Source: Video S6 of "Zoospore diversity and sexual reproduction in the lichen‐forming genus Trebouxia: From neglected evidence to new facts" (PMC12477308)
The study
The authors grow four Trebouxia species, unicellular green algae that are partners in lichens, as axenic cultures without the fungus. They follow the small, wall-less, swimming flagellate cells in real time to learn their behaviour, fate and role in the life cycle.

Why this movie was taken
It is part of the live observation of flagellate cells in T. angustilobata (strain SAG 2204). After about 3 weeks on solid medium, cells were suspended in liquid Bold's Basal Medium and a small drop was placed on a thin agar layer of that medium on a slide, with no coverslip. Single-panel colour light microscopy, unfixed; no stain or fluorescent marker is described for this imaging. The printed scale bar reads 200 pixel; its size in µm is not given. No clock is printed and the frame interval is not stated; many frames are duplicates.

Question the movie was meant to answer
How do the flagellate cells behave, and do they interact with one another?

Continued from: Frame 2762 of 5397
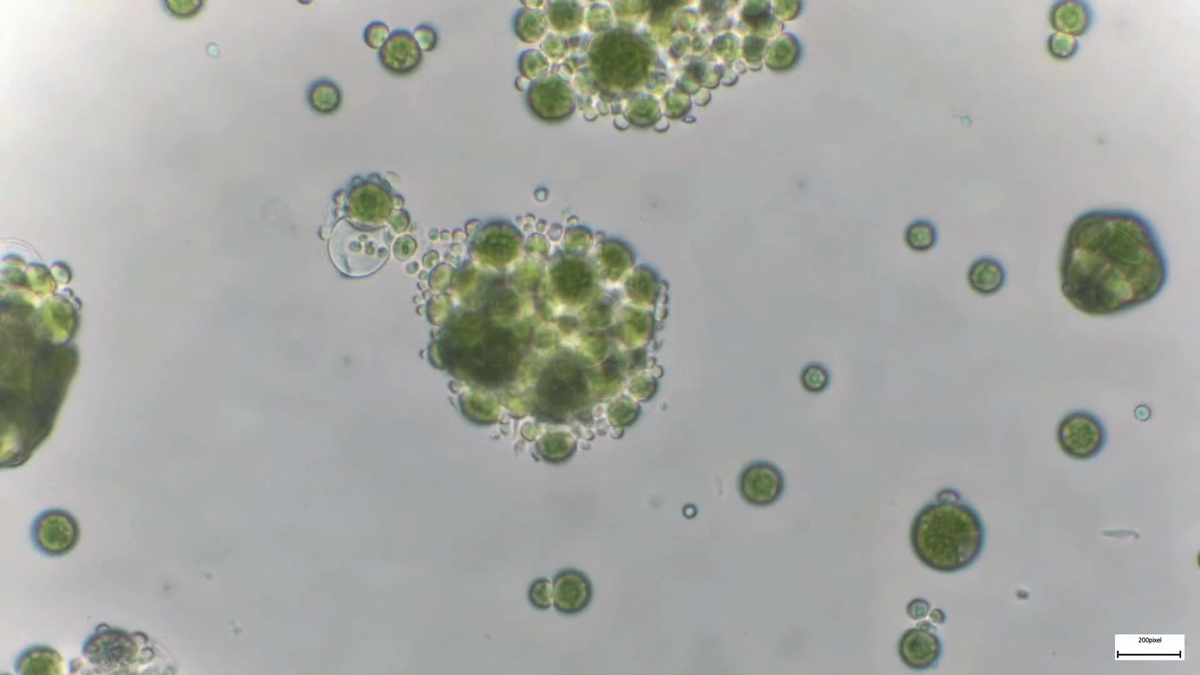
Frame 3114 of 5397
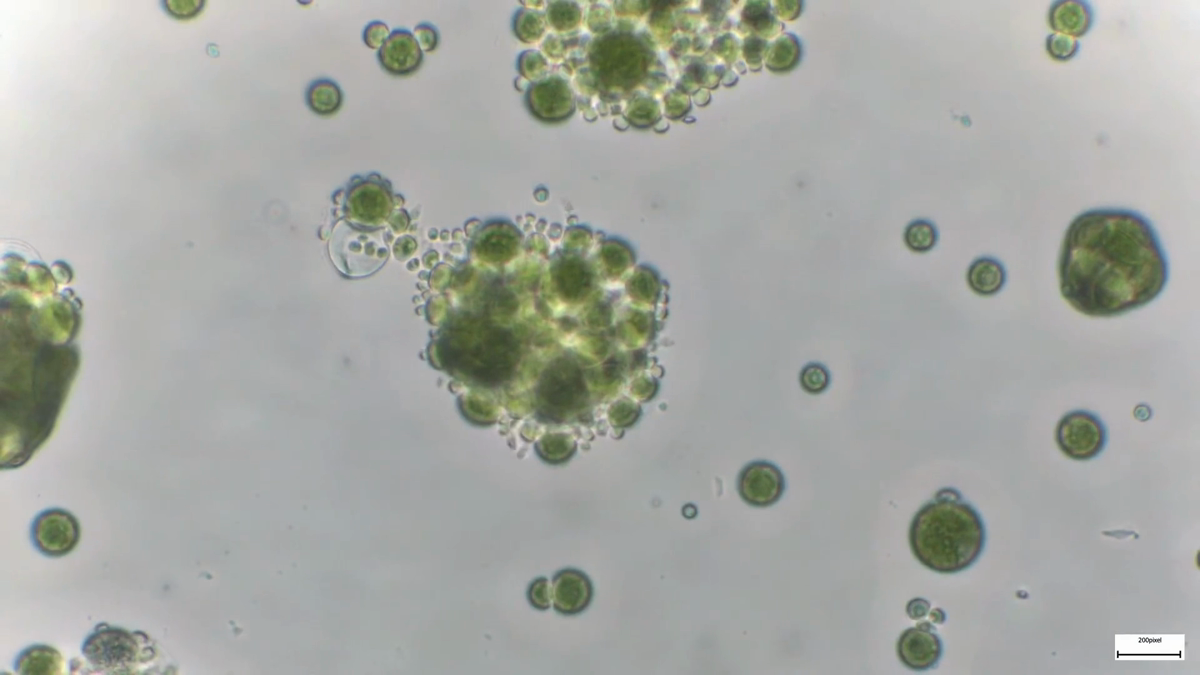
The flagellates keep visiting walled cells, and none of these contacts becomes a pair. The swimmer on the outer side of the walled cell above the spent sporangium is gone for the first part of the interval, and a slender body is back at that site later on. Another comes in above the central colony's upper shoulder, near the small free cell, and late in the interval stands there swinging on the spot with one end toward the surface. Others move along the lower-left flank. Repeated returns to a few places fit swimmers that circulate close to the colony and pause against it.

The rounded body beneath the walled cell beside the sporangium holds its site. It is nearly spherical in some views and slightly longer than wide in others, sometimes with two darker halves, so it is still turning a little. A zygote not yet fully blended, or one cell with a lobed chloroplast, would look like this.

The focus shifts toward the end, so pale bodies newly visible along the right flank need not be arrivals. The fixed thin body beside the solitary walled cell sharpens without moving. The daughters inside the empty wall remain, and no release or wall formation is visible.

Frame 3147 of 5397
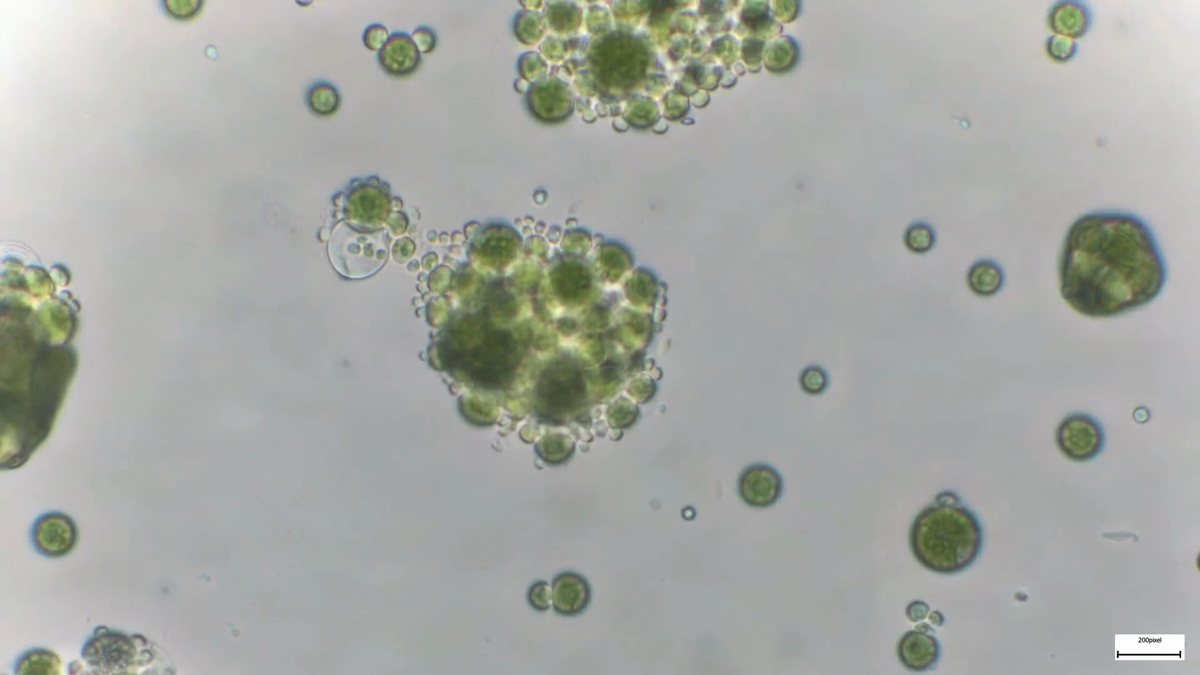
The algae hold their arrangement over this short interval, and the flagellates linger where they were rather than dart away. Three thin, pale bodies persist near the same sites: one beside the walled cell next to the spent sporangium, one above the central colony's upper shoulder, and one off its right flank. The one above the shoulder swings from one side to the other while one end stays near the small cell beneath it. Refocusing would not turn a cell about one end, so this is active pivoting, probably by flagella too fine to resolve while the cell is lightly held.

The focal plane does shift: walled cells sharpen while the immobile bodies beside the solitary walled cell and on the far side fade together. Out of focus, the rounded body beside the sporangium briefly shows two dark halves with a pale line between, a hint that it still contains two chloroplasts or two lobes of one. It keeps its site.

The daughters inside the empty wall look more separate but have not moved out. No release or new pairing is visible.

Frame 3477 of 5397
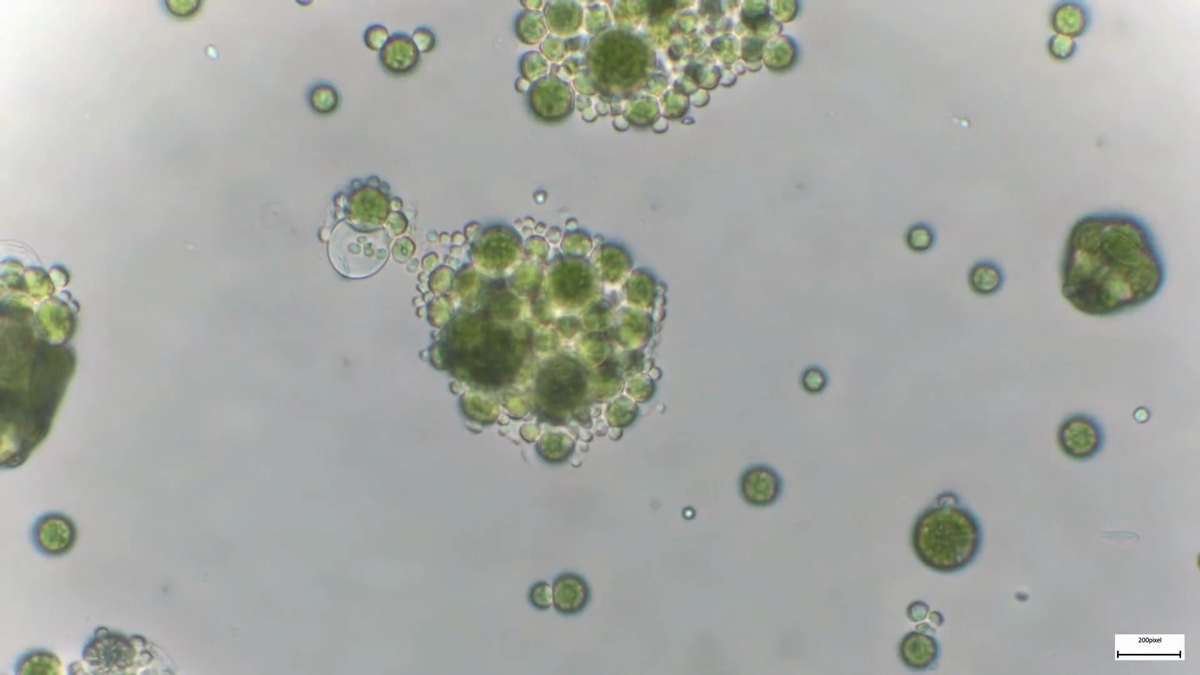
The flagellates continue to circulate at the colony surface without pairing. The slender swimmer above the central colony's upper shoulder stays in that stretch through the whole interval, sliding a short way along the surface and back and changing tilt at nearly every step. It fades almost to nothing in some views, as a thin cell does edge-on, and then returns. It therefore never left, and brief disappearances elsewhere may often be the same effect. Another swims along the lower-left flank early on and has moved out of that stretch later.

The rounded body beneath the walled cell beside the spent sporangium stays compact at its site, with no second cell approaching it.

The refocus is informative about the walled cells. The large angular body, which I called a possible partitioning sporangium, shows rounded compartments with clear boundaries inside the same outline. This supports several packed protoplasts or cells, either daughters still held by a mother wall or a tight packet of older cells, but it is a different optical section rather than new division.

Inside the spent sporangium wall, about four distinct small bodies stay put, again consistent with retained, non-motile cells. No release is visible.

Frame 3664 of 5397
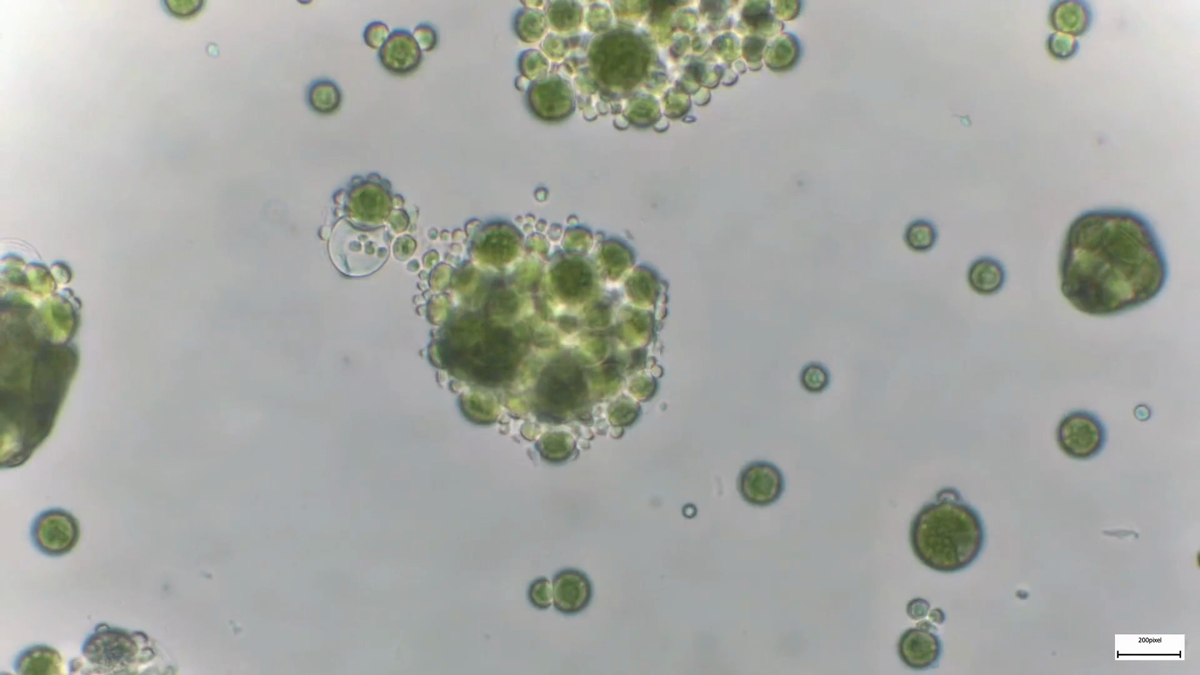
One flagellate can now be followed step by step, which settles that these bodies swim. The slender cell above the central colony, below the small free cell, hovers and turns there through the first half of the interval, then slides along the margin to the upper-right shoulder and is still there at the end. Its profile changes from a thin line to a broad oval as it goes, so it rolls or turns while travelling. It keeps within about a body length of the walled cells all the way. Only one body is seen in that stretch at a time, so this is not a meeting of two.

A second swimmer works the lower-left flank, moving up it and ending beside a small walled cell. The rounded body beside the spent sporangium stays in place.

The late refocus brings out the fixed thin body beside the solitary walled cell at its old site. The large angular body's rounded compartments now look more faceted, so its internal partitioning is less certain than I suggested. The spent sporangium's thin wall shows a crease, fitting an emptied, slack envelope, and the few daughters inside stay put. No pairing is seen.

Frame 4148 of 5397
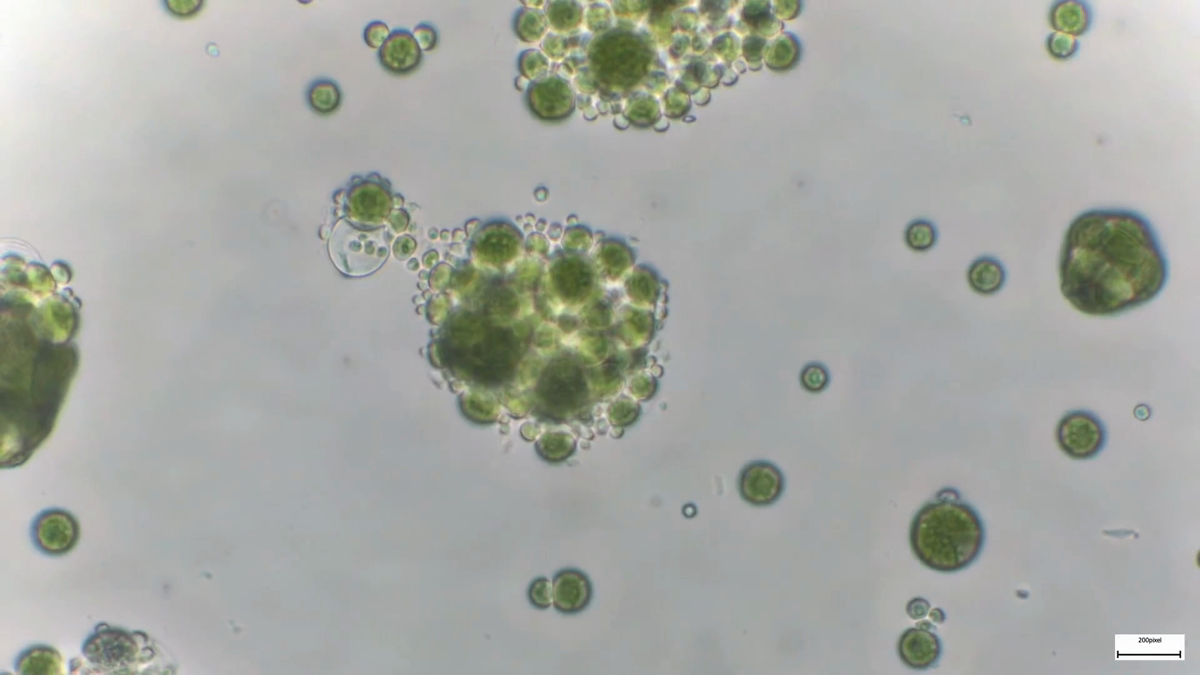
The flagellates keep working the edges of the central colony, and several places are occupied at once. One or two slender bodies move along the upper-right shoulder and right flank for most of the interval, sometimes passing close to each other and separating. Another swimmer stays beside a small walled cell at the lower-left flank for much of the interval, turning between round, oval and thin profiles without leaving or rounding up for good. Focus on the neighbouring walled cells is fairly steady, so this is real movement. Passing without sticking suggests that most encounters between swimmers here are chance meetings in a narrow zone.

In the later part, a thin swimmer again stands on the outer side of the walled cell above the spent sporangium, the site used by earlier visitors. Repeat visits to one place could mean attraction to walled cells, or simply swimmers confined near surfaces.

The rounded body beneath that cluster has not moved, and the daughters inside the empty wall have not left. The thin body beside the solitary walled cell remains fixed. No release or wall formation is visible.

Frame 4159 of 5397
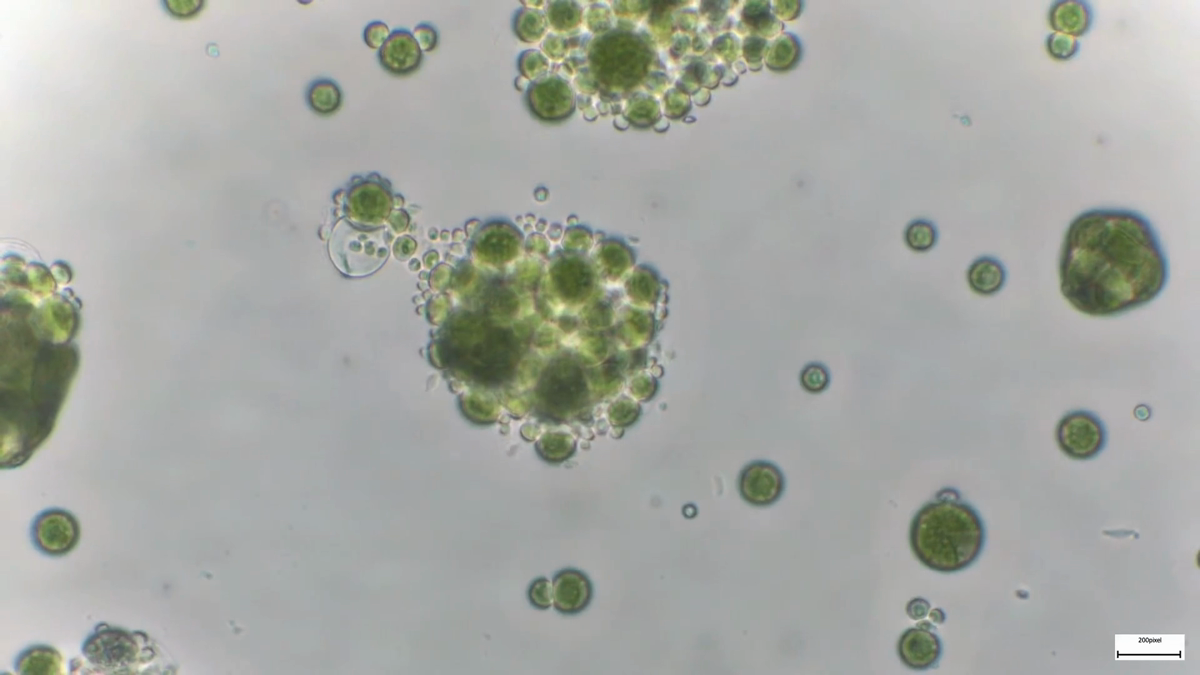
One flagellate candidate is probably moving under its own power at the lower-left flank of the central colony. A slender, pale body there starts tilted along the colony surface, then swings to lean outward across that surface and looks broader, ending slightly farther into the liquid. The walled cells beside it stay equally sharp and in place, so neither refocusing nor stage movement explains the turn well. A wall-less cell pivoting on a light contact, driven by flagella too fine to resolve, would reorient this way; passive rolling is also possible.

A faint body off the right flank also seems to sit a little farther out, while another lower on that flank keeps its place. The visitors at the upper-right shoulder and beside the walled cell above the spent sporangium also hold still, consistent with pauses or attachment. The four daughters inside the empty wall stay put, and no pairing or fusion is visible.

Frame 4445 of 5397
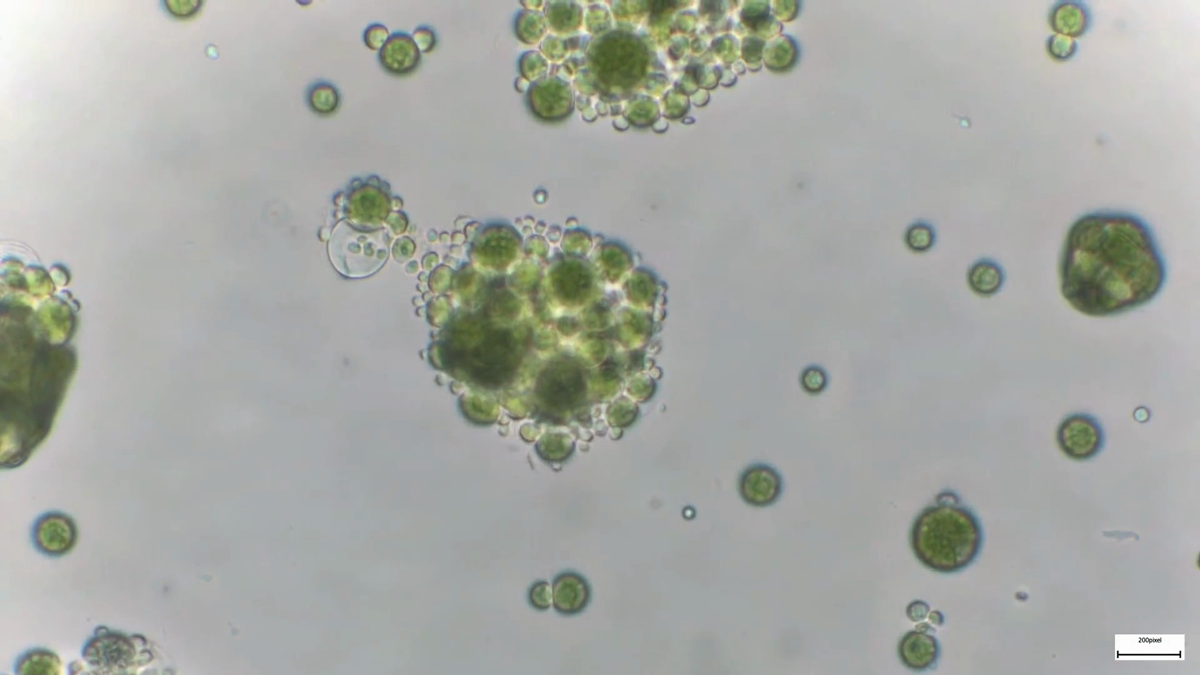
Two flagellates now travel along surfaces in unbroken steps, the best evidence yet for sustained swimming. At the lower-left flank of the central colony, one first goes back and forth near a small walled cell, then follows the curve of the next large cell down the margin, close to its wall, while the walled cells stay in place. Its path runs both ways before it runs down, so this is patrolling rather than one-way migration.

The other leaves the walled cell above the spent sporangium, where swimmers have repeatedly paused. It crosses the gap just above a row of small cells, turning as it goes, and reaches the colony's upper-left edge by the end. Each position is a small step from the last, so it is very probably one cell moving from one resting place to another. Throughout, both keep near walled cells.

The rounded body beneath the sporangium's cluster does not join this movement; it stays where it settled, again suggesting it no longer swims. The late refocus hides only the fixed bodies in open liquid. The daughters inside the empty wall remain, and no swimmer joins another.

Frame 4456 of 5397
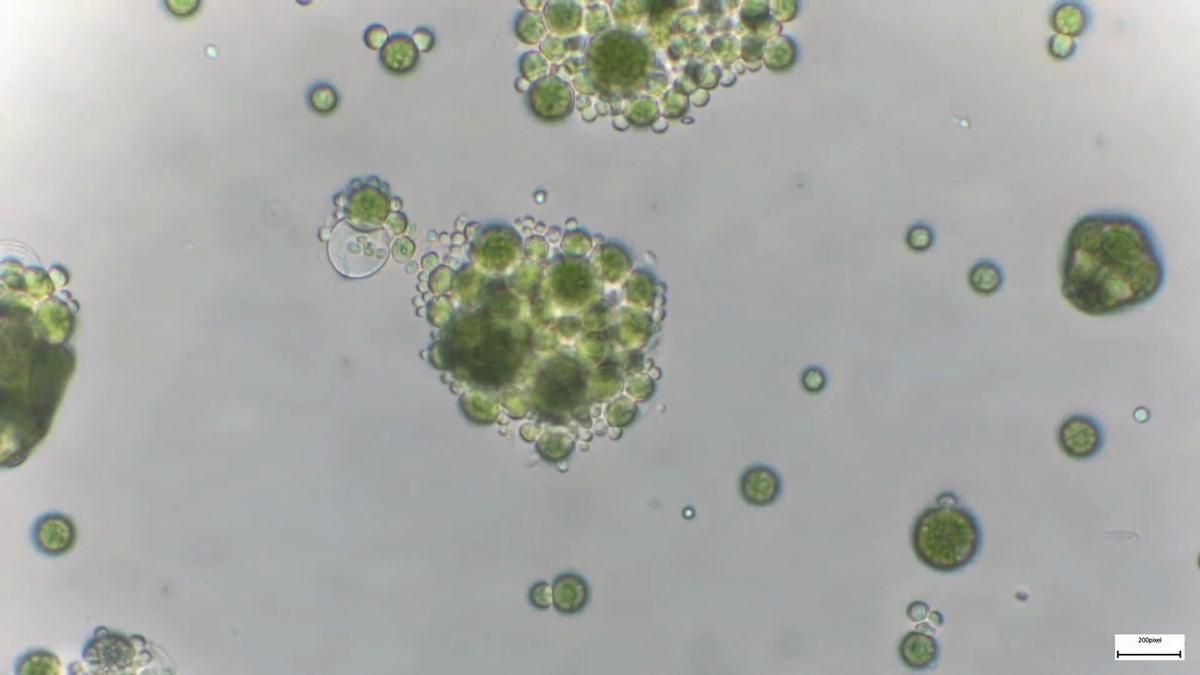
The flagellate candidates shift again at the colony margin over this brief interval, while the walled cells stay in place. At the upper-right shoulder of the central colony, where there was only a thin, faint trace, a pale, broader body now stands slightly out in the liquid. It could be a swimmer turning its wider side toward us or a new arrival; no path shows which. The small body off the lower right flank keeps its site but goes from slender to rounder, which a cell tipping end-on would also produce, so this is not evidence of wall formation.

The slender body beside the colony's lowest walled cell is no longer visible, so the traveller I followed down that margin did not clearly settle there. Focus differs only slightly, but enough to hide so thin a body. The four daughters inside the empty wall remain, and no pairing or fusion is visible.

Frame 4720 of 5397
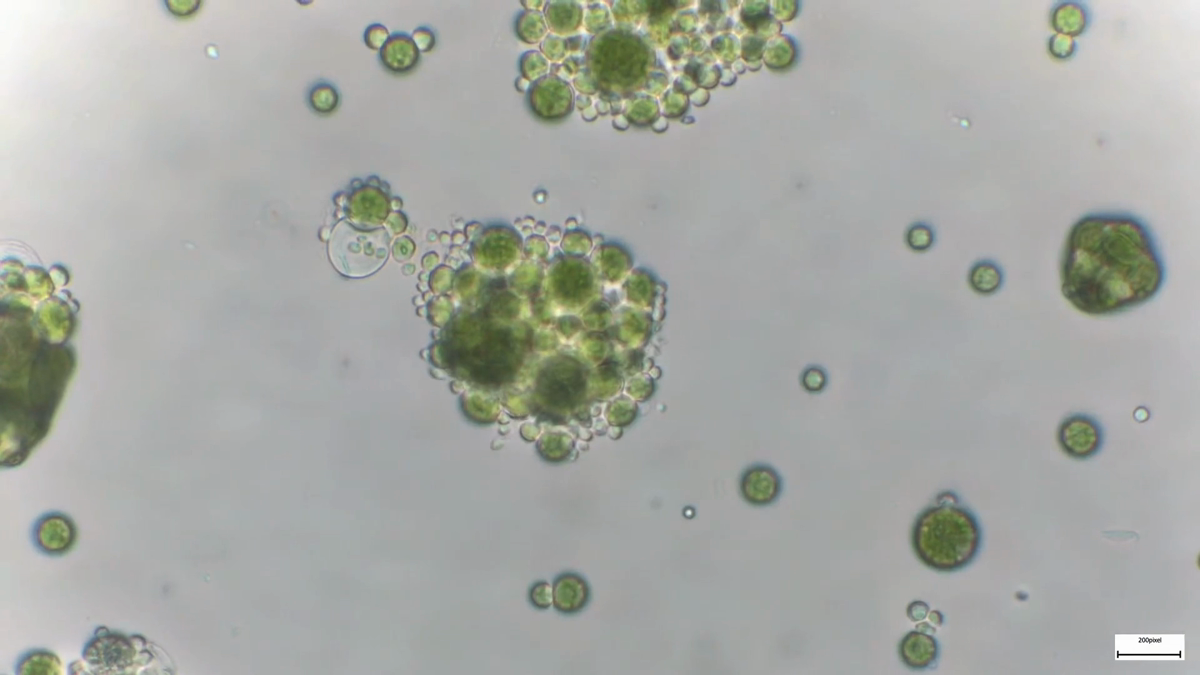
The flagellates keep patrolling the colony surface in separate stretches. At the lower-left flank two are present at the same time: one stays beside a small walled cell higher on the margin, turning constantly between thin and broad profiles, while the other shuttles between the lower small cells and the lowest walled cell, going down and coming back up. They stay well apart, so the two routes are two cells rather than one traveller, and they do not meet. At the upper-right shoulder another slender body changes place along the edge and is gone by the end. Neighbouring walled cells stay in place and in similar focus, so this is active swimming.

The small, pale-green body in the gap beneath the walled cell beside the spent sporangium is the former spindle, which has held this site since it rounded up. It is compact, does not travel and has attracted no other swimmer. That suits a zygote or a settled zoospore equally; no flagellar loss or new wall is resolved.

The daughters inside the empty wall remain.

